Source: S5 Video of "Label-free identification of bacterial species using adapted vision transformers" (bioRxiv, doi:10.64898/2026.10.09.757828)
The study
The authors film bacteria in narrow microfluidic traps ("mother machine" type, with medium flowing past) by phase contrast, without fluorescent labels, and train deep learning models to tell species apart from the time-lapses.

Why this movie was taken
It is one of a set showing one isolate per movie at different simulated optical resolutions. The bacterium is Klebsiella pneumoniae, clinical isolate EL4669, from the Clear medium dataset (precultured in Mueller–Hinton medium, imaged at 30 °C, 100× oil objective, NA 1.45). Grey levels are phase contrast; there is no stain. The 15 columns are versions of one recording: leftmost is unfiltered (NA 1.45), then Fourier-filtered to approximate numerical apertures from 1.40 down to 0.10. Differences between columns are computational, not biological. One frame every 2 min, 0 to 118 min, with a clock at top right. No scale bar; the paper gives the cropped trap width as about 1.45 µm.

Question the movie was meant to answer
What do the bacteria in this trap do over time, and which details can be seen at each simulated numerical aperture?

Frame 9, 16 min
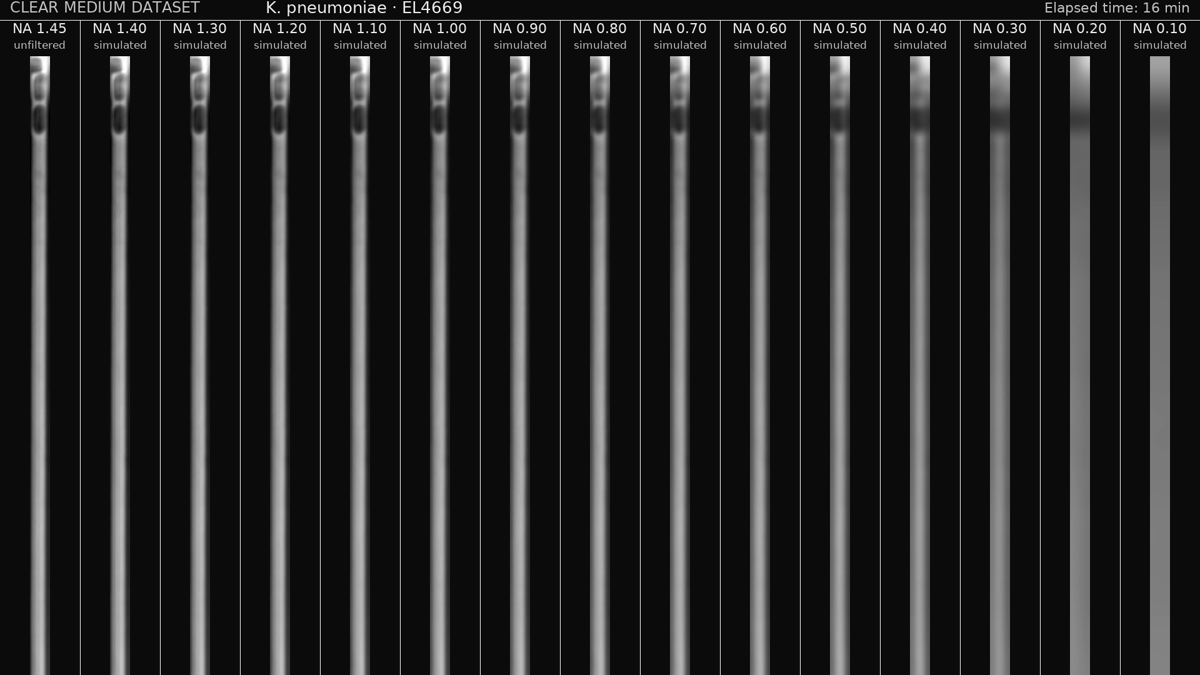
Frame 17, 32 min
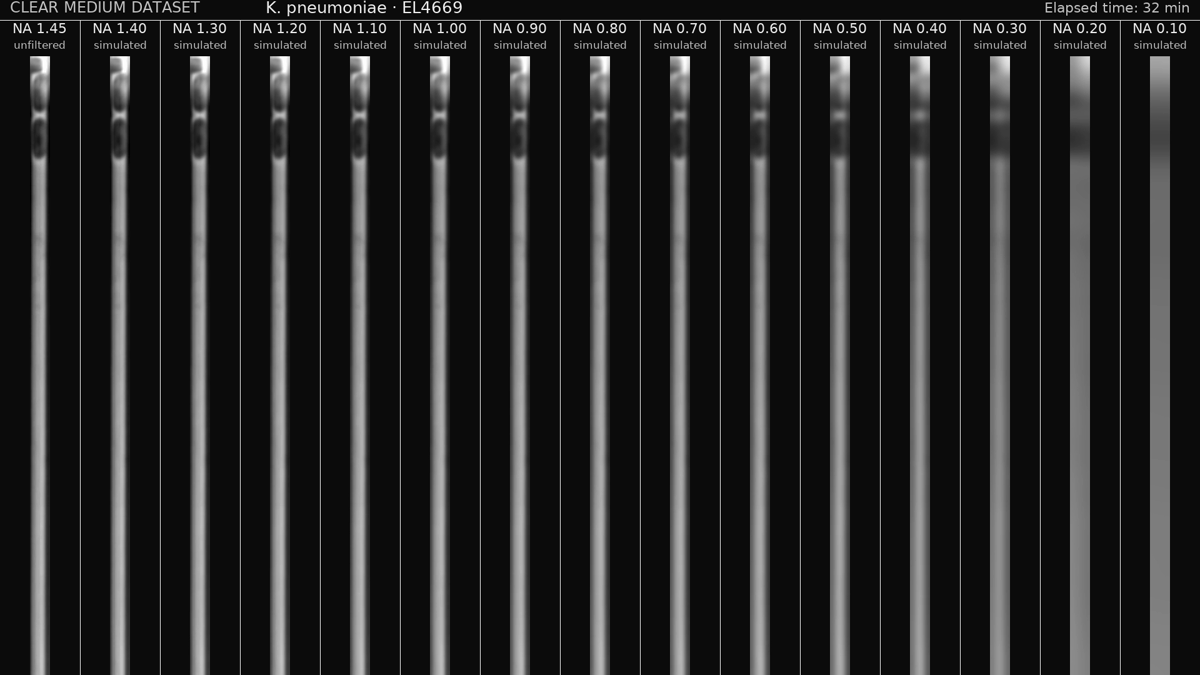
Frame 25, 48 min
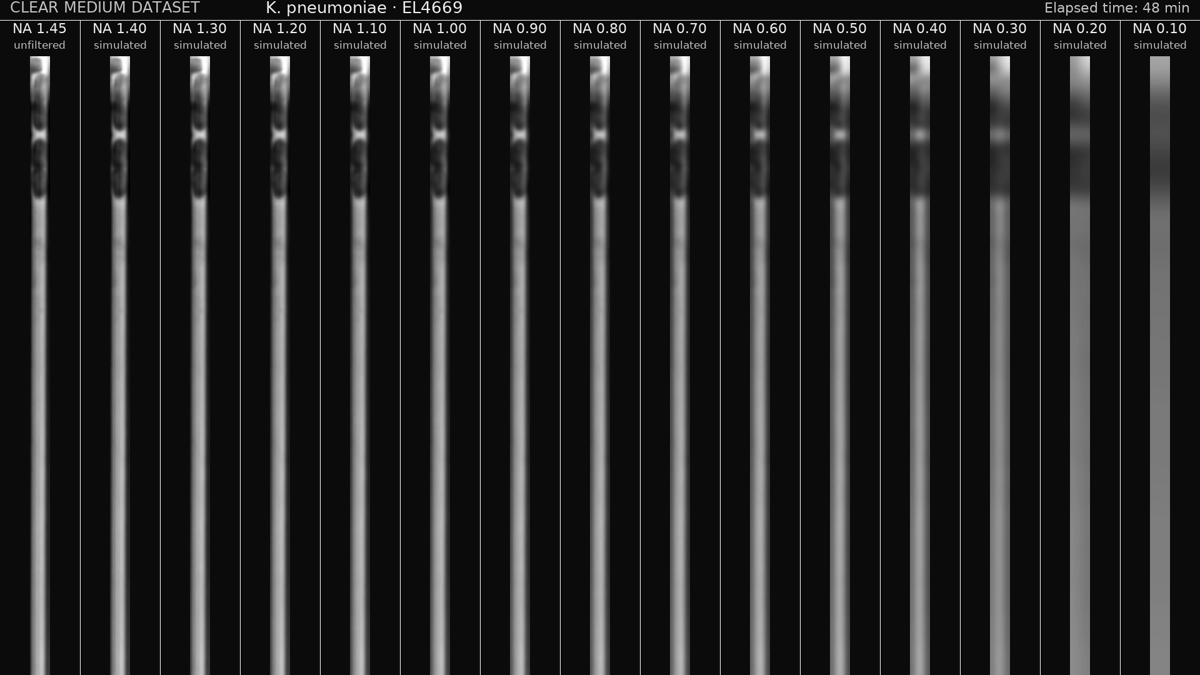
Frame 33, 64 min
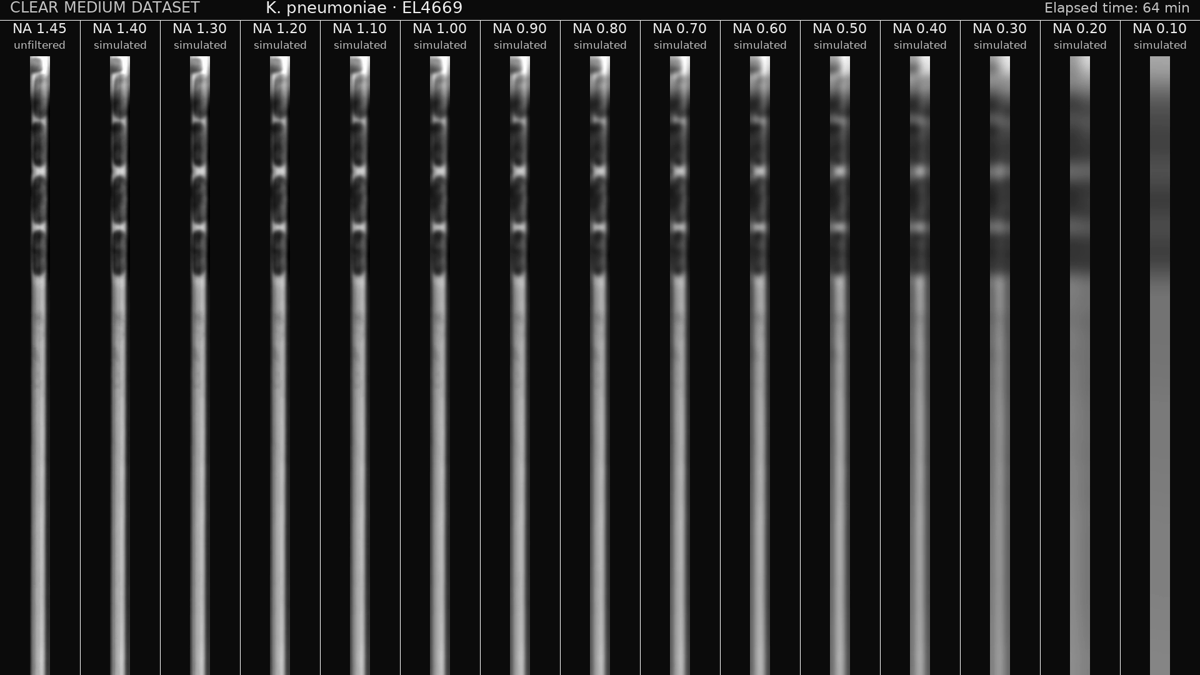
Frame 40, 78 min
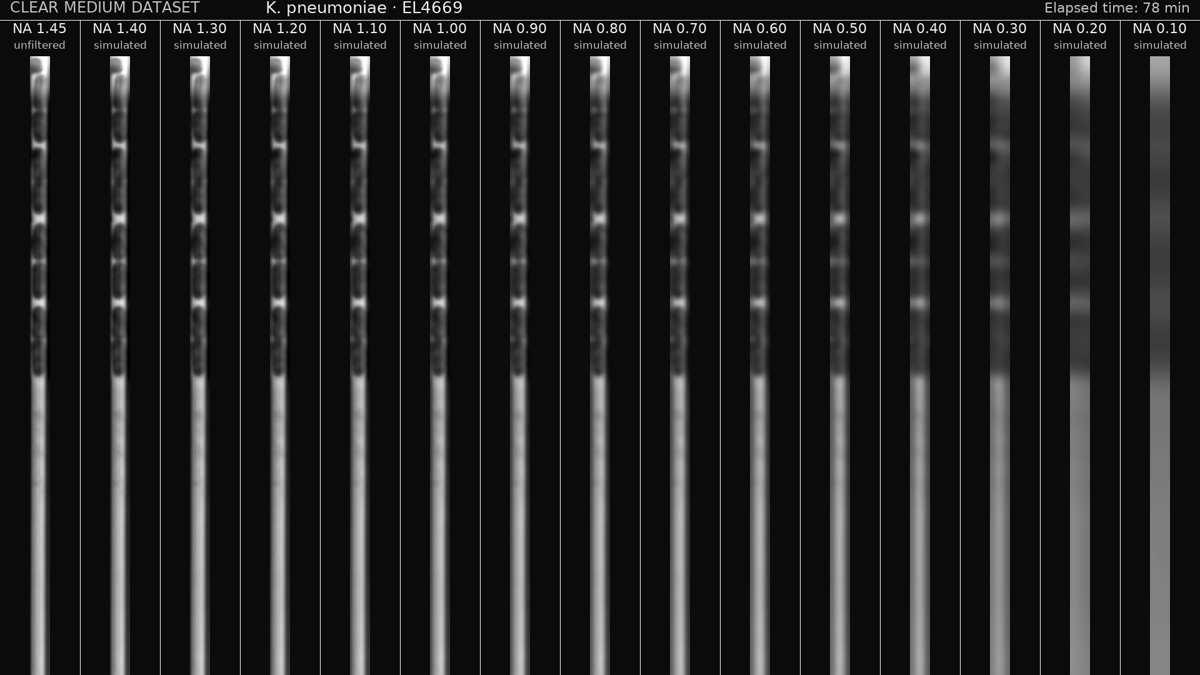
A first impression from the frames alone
Faint material ahead of the file changes position and later seems to be pushed along by the leading cell. Seen in frames: several faint dark smudges lie in the supposedly empty channel beyond the outermost cell. They are clearest from about 20-30 min. From about 50 to 64 min, and apparently to about 86 min, the nearest one keeps a roughly constant lead of about 3 µm (judged from the trap width) while the cell front advances many micrometres, so it is not a fixed chip blemish. Before about 48 min the front appears to catch up with it. The notes never mention this material. Inference: the file may act as a loose piston, pushing a plug of medium that carries shed capsule, slime, vesicles or loading debris. If so, little medium leaks past the cells outward, which would bear on how the innermost cells are fed. The contrast is very low, and different smudges could be mistaken for one another.

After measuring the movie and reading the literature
Growing Klebsiella cells push faint debris down channel
In this movie, faint material in the channel ahead of a growing file of Klebsiella first drifts and stalls by itself, and once the file has come within about 3 µm it moves ahead of the cells as one piece; what it is made of, and what fills the clear space between it and the cells, was not tested.

What the lump is, what drives it while free, and what fills the clear space between it and the cells were not tested: there is no stain, tracer or mutant here. The motion itself is well measured.

In the unfiltered column a train of faint dark bands moves over a nearly static channel texture. The strongest band was tracked against the pole of the outermost cell. From 0 to 26 min it ran ahead, 5.4 µm against 2.1 µm for the front. From 28 to 48 min it nearly stopped while the front came 3.3 µm closer. From 52 to 98 min it stayed 3.10 ± 0.10 µm ahead over 30 µm of travel. Steps of band and front were unrelated before (r = -0.20) and nearly identical after (0.99). Bands kept spacings of 2.7 and 4.8 µm with about 0.04 µm scatter, so in this one trap they belong to one cohesive thing (inference from diffusion).

S1 holds this trap (r = 0.993) and seven others with moving material, all isolates EL4669 or EL4990. In 8 of 8 the object stalls, or moves back, while the front advances 29-142 px. In 7 of 8 it then travels with the front, the eighth being weak; a pole-aligned profile shows the dip in these and not in 6 of 6 control traps. Two of two fixed blemishes do not move. None of 8 E. coli EL4668 and none of 4 EL4991 traps showed it by eye, and odd specks occur in other species, so I claim no species rule.

A piston that carries medium therefore fails as a general account: liquid must get past the cells or the object. The source Methods describe a constriction that lets medium through; a paper with this chip gives 300 nm and liquid passing over the cells. The best account is a loose cohesive lump, pushed at short range. Against a simple contact picture, the locked gap differs several-fold between traps and drifts in some, so coupling through trapped liquid at close range is not excluded.

The paper prints the effect without comment in what I read: S2 Fig appears to show this trap and S24 Fig another EL4669 trap; S25 Fig shows none. Debris in such traps (PMC12375708) and pushing and friction in growing files (PMC5938360) are known. What remains new is the tracked stall, catch-up and joint movement, a modest addition. Searches were few. Tracer beads, a capsule stain and a capsule-deficient strain would decide composition and coupling.

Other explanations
1. Loose piston pushing a plug of medium (reader). For: gap constant and slope 1.005 in frames 27-50; several clear gaps persist while locked. Against: in 8 of 8 traps the front advanced 29-142 px while the object moved 9 px or less outward, and in x=629 it moved 38 px toward the cells. So liquid passes the cells or the object. As a general account about 5%; as close-range coupling through trapped liquid in the late phase about 20%, not excluded.
2. Pole halo or diffraction fringe. Against: uncorrelated with the front before frame 26, and absent in 6 of 6 control traps at the same distances. Below 2%.
3. Registration drift, filtering or blemish. Against: unfiltered data; same trap in S1 (r = 0.993); 2 of 2 blemishes fixed. Below 2%.
4. Ghost of a neighbouring trap. Against: constant, non-growing spacing and locking to this front. Below 3%.
5. Lysed-cell remains. A version of the main account; in 1 trap (x=670) the lump is absent early and in place by frame 9. Cannot be separated from slime or debris.

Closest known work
PMC12375708 (passages read), nearest: same chip design. Blood-cell debris and bacteria trapped in the channels raise resistance and cut through-flow; liquid passes over the cells at a 300 nm restriction. Same: loose material in leaky traps. New here: tracking of such material, its stall while cells advance, and its later movement with the file.
PMC5938360 (passages read): E. coli in dead-end channels; wall friction of the file limits growth; designs with a small end opening divert flow past cells. Same: growing files exert force along the channel. Differs: no foreign object, other species, sealed end.
PMC12416834 (word search only): one abstract passage matched, nothing on debris or capsule.
PMC9045188 (abstract only, not opened): K. pneumoniae extracellular polysaccharide can aggregate; bears only on what the lump might be.

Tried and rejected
Results against or not helping:
- Intensity step as a sign of denser medium behind the object: main 0.949 to 0.914, but control x=590 also darkens by 1%, and x=250 goes the other way. Not used.
- Common pressure jump: main and x=670 step inward near frames 19-20, x=629 does not. Not claimed.
- x=270: lock measured at 4-5 px, where the tracker may follow the pole halo; profile dip only 0.91 vs 0.95. Counted as weak.
- x=629 and x=651: tracking fails once the object leaves the window (after frames 45 and 32); x=651 r falls to 0.45 at frame 23. Main trap in S1, frames 15-17, r 0.38-0.69; the main movie's peak track was used.
- Locked gaps are not constant across traps and drift in four of them.
- The band about 1.5 µm ahead of the front is probably a high-pass artefact of the halo; ignored.
- Species claim: rejected. EL4991 0 of 4, trap choice unknown, specks elsewhere.

